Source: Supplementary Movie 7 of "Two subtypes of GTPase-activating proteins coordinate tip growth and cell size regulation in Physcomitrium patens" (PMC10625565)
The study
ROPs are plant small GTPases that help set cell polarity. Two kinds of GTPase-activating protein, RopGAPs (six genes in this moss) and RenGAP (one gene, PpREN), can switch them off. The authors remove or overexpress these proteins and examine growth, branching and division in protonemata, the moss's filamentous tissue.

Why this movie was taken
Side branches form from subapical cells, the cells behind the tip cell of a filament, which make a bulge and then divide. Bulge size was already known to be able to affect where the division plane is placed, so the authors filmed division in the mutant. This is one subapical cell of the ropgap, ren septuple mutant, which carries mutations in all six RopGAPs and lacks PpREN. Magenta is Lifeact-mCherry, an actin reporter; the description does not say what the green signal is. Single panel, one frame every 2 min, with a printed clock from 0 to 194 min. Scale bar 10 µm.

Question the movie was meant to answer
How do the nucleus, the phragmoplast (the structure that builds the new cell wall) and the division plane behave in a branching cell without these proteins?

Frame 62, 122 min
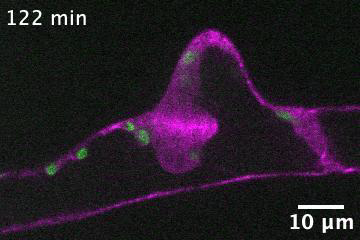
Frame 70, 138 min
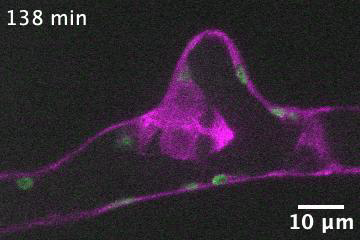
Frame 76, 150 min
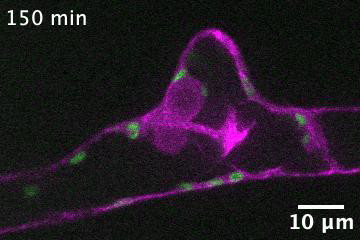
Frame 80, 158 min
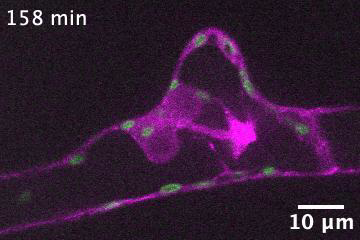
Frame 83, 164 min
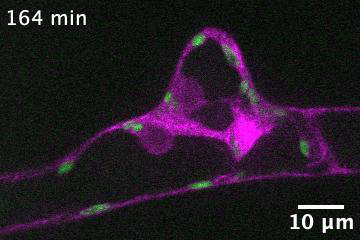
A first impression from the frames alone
The phragmoplast expands from one side, drifts toward the opposite wall, then turns and docks at the bulge's far base. Frames: the Lifeact band forms against the near flank at 122 min. Its free end advances at a fairly even pace and tilts toward the opposite wall until about 150 min. It then sends arms to the far flank (152-164 min) and shifts to the far base, with broad contact by 168-170 min. Knowledge: actin and myosin VIII guide moss phragmoplasts to the cortex. Inference: the final plane is not simply the plane of the early band. A cortical cue at the bulge neck may survive without these GAPs and correct the course late. Passive capture by the nearest cortex is the main alternative.

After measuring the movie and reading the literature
A growing cell wall bends toward its target
In one branching moss cell lacking seven GAP proteins, the wall-building machinery grew from one side of the bulge, first headed too low, and then bent back toward the far side of the bulge's neck; what bends it is not shown.

What is missing comes first: this is one cell, with no 3D stack, no label for plate, microtubules or myosin VIII, and no intervention. The other movies opened show no division. The path can be measured; its cause cannot.

A moss side branch is cut off by a wall across the neck of a bulge. In this septuple mutant cell the wall-building phragmoplast starts on the near flank, with a wide vacuole between it and the far side. The first reader saw one-sided growth, a drift toward the opposite wall, and a late turn to the far base.

The observation holds. The actin band appears at 120-122 min. Its free edge advances at 0.18-0.23 µm/min while the band tilts from about 10° to 19° toward the opposite wall. Its heading then changes from 14° downward to 18° and 31° upward. The rise is about 5 µm by brightest pixels and 2.6-4.3 µm by thresholded centroids. The turn falls at 152 min by the first method and 144-146 min by the second. Vertical drift is too small to explain it.

The laid part does not swing: it stays at 15-19°, and its straight extension would miss the final site by 7-10 µm. Only the growing edge bends. Until about 152 min the edge was nearer the opposite wall than the neck, which argues against the simplest nearest-wall capture; distances were almost equal around the later turn estimate, and the third dimension is unseen.

A link to the far neck rises above vacuole controls at 144-150 min and strengthens sharply at 152 min. It fits guidance by actin-rich cytoplasm, but two results count against a simple version. A weaker link to the opposite wall was present earlier and persisted, and the centroid-based turn precedes the strong far link. Whether the link steers the edge or follows its approach is therefore open. Earlier attachment outside the plane is a serious rival.

The source paper already states one-sided attachment, directional expansion, delay, and that these proteins are not essential for guidance; Fig. 5d appears to show this cell. Its wild-type companion also has a low edge before the far base, so the dip is not evidently mutant-specific. Supplementary Fig. 11 is static. In moss, myosin VIII marks the bulge neck before prophase and the phragmoplast ring reaches it; in maize, phragmoplasts returning to the division site are scored.

What remains new is small: a measured dip and edge-only bend in one cell. Three-dimensional imaging of plate and myosin VIII in many wild-type and mutant cells, with links cut before the turn, would decide.

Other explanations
(a) Out-of-plane attachment (about 25%): the disc had already fused around the rim above or below, and the visible edge only closes the last gap of a curved sheet. Methods do not say whether this is one plane or a projection. Not excluded.
(b) Passive capture by the nearest cortex (about 20%). Against: the opposite wall was nearer until about 152 min. For: distances differed by about 1 µm or less at 150-156 min, the neck was nearer from 158 min, and the third dimension is unseen.
(c) Uneven actin accumulation shifts the bright centroid without a plate turn (about 5%). For: size and time of the turn depend on the method. The late lower boundary of the mass is mixed: it withdraws at x 260 but extends at x 280-290. Against: the sign is the same in all 4 thresholds and the brightest-pixel track.
(d) Drift or focus: vertical drift rejected.
(e) Mutant-specific misguidance: not supported. The wild-type cell in Fig. 5d has a similar low edge and far-base mass; the authors report no obvious plane-orientation defect.

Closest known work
PMC10625565 (source, opened in passages): same one-sided start, directional expansion, arrival at the far base and guidance conclusion; does not describe the downward phase or late bend.
PMC4171706 (opened in passages), Wu and Bezanilla 2014, nearest known: in moss branching cells without a preprophase band, Myo8A accumulates at the bulge neck before prophase and a ring on the expanding phragmoplast reaches it; loss of myosin VIII misplaces plates at branch sites. Same target and actin-based model; differs in genotype, and the passages read describe no tilted start or late bend.
PMC11234383 (opened in passages), maize: divisions scored by whether the phragmoplast 'returned to the division site', so late return is a known kind of event, though in cells with preprophase-band sites.
PMC9072379 (opened in passages): spindle motility skews division in moss gametophore initials, not seen in protonemata.
PMC7961494 (opened in passages): review of cortical guidance.
PMC10118269 could not be opened.
Left as new: the measured dip and edge-only bend in one mutant cell.

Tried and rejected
Drift: rejected. Whole-plate rotation: rejected, laid part stays at 15-19°. My first reading that the opposite-wall link was only noise: withdrawn, it exceeds matched vacuole controls. My first claim that turn and strong far link fall within two frames: narrowed, it holds for the brightest-pixel track only. My first claim that the lower side of the mass withdraws late: narrowed, mixed by column. Single-column midlines beyond x 230 are noisy and not used. Ten searches found no report of this late bend in moss branching cells, a limited search.

